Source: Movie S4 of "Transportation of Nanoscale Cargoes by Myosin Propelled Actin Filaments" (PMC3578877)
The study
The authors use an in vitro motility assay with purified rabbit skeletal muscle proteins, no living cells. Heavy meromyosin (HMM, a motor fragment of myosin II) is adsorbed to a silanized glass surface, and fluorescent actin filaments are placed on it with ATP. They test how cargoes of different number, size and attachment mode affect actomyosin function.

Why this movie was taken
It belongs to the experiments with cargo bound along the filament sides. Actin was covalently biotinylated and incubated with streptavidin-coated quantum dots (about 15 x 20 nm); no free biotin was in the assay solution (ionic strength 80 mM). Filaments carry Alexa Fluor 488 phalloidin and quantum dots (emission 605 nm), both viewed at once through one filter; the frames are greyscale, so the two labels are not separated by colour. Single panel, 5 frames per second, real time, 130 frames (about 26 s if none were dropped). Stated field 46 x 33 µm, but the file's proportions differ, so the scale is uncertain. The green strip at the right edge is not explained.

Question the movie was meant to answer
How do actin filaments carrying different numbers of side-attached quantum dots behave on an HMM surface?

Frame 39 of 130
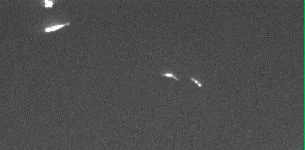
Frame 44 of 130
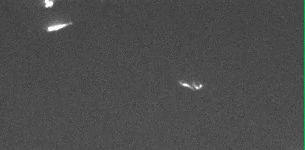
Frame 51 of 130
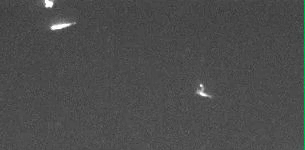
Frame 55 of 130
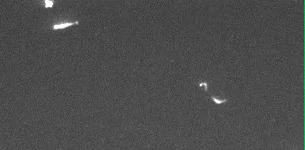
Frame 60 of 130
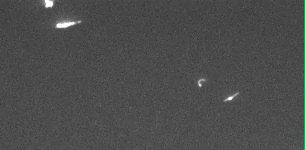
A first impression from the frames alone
Side-loaded actin becomes a one-way rotor: nearly five turns about a freely swivelling front anchor. Seen in frames: the front spot stays within about 0.2 µm (uncertain scale) for some 18 s. HMM keeps pushing the rear, so the filament buckles and then rotates always in the same sense. It turns at about 65°/s in the first 2 s and near 110°/s later, without slowing, reversing or breaking free. Established: pinned filaments in gliding assays can spiral. Inference: several full turns without build-up of resistance need a single, torsionally free attachment, such as a dot held by one bond or one flexible HMM molecule. A cargo-made pivot would be an unintended way for side cargo to turn linear gliding into rotation. The sense is already set in the first buckle, before the other filament reaches it, so the encounter did not choose it.

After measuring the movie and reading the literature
Quantum dot on actin may act as pivot
One gliding actin filament carrying two quantum dots snags at its front and is driven by myosin around that point for about five turns in one direction, as the source paper itself reports.

What cannot be tested comes first. The movie has one greyscale channel and one rotating filament, so it cannot show that the quantum dot, and not a defective myosin beside it, is the anchor. Separate channels, many filaments with and without dots, or a free-biotin comparison would be needed, and these files do not supply them.

What is seen is clear. A faint actin filament glides right with a bright spot at its leading tip, stops near frame 40, buckles and turns about the tip until the movie ends. I fitted an arc plus front spot to each frame. From frame 57 to 130 it turns 1529 degrees counter-clockwise; with about 0.9 turn read by eye earlier, about 5.1 turns. The front stays within 0.29 px SD while the tail circles at 5.1 px. The mean rate is 105 deg/s, uneven, with a pause of about 1.2 s but no sustained reversal or progressive slowing. Frames are not repeated and drift is negligible. The kink precedes contact with the neighbour.

The tip spot switches off in two single frames while gliding and a second spot behind also switches off, which suggests dots (inference). Rotation without wind-up implies a link that can swivel (inference).

Three results narrow the cargo claim. First, the same filament stood still and nearly straight in frames 1-12 with both spots visible and did not rotate, so 1 of its 2 stops gave rotation. Second, in Movie S3 a dot circled clockwise for about 1.8 turns around a place with no visible dot, then left; its filament is unseen, so it may have looped freely. Third, 0 of 5 other movies show a matching front-dot rotor. In Movie S1 a pinned dot-free filament swings one way and back, which is in line with the cargo reading but is a single case.

The source paper already reports the event. The Movie S4 legend describes the filament, its front dot, the stop and five counter-clockwise turns, and reads it as unconstrained rotation about a dot driven by HMM. The Results add a filament that made 30 turns, and the Discussion suggests dots trapped between HMM without rigid attachment. The figures for this experiment do not plot it. Rotation of front-pinned filaments is itself established, as summarised in PMC12056559.

So the observation is confirmed, the pinned swivel is well supported, the dot as anchor is likely but unproven, and only small details are new.

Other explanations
1. The tip is held by a dead or rigor-like HMM beside the dot, the dot a bystander. For: spiral defects are known for pinned actin without dots, and the S3 circling has no visible central dot. Against: the dot lies at the pivot here and, per the text, in a second case. About 0.3, not excluded.
2. Free gliding in a small circle. Against: pivot SD 0.29 px, tail radius 5.1 px. Below 0.02. It does remain possible for the S3 dot.
3. Collision or cross-link with the second filament sets the turn. Against: the kink comes first, and the neighbour leaves while rotation goes on. About 0.02.
4. Drift, display or repeated frames. Against: checks. Below 0.01.
5. A fixed handedness of the motor. The two reported cases are counter-clockwise, but the S3 dot goes clockwise; too few to test.

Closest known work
PMC3578877 (opened): same filament, turn count, sense and explanation, plus a 30-turn case. Left as new: the frame-by-frame rate, the pause, the tip-spot blinking, and one clockwise circling dot in Movie S3, not mentioned in the passages I read.
PMC12056559 (opened): simulated filaments pinned at one end on motors rotate one way or beat; it cites Bourdieu 1995 (spiral defects) and Winkelmann 1995 (myosin attachment flexibility), neither opened by me. Same mechanics, no dot cargo.
PMC9719553 (abstract only): microtubules bend after tip pinning and break; different motor and filament.

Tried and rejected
Free circling in S4: rejected. Drift and repeated frames: rejected. Neighbour as cause: rejected on timing. Wind-up or slowing: not found apart from one pause. Bright pivot as mere lack of motion blur: not the whole account, since the spot is at the tip during gliding and blinks. Automatic search around 74 bright spots in S3 for orbiting partner dots: mostly noise or fixed neighbours, not a rate estimate; two windows were checked by eye and one held the circling dot. Dot-free one-way rotors in S1 and S2: none clear, sample too small.

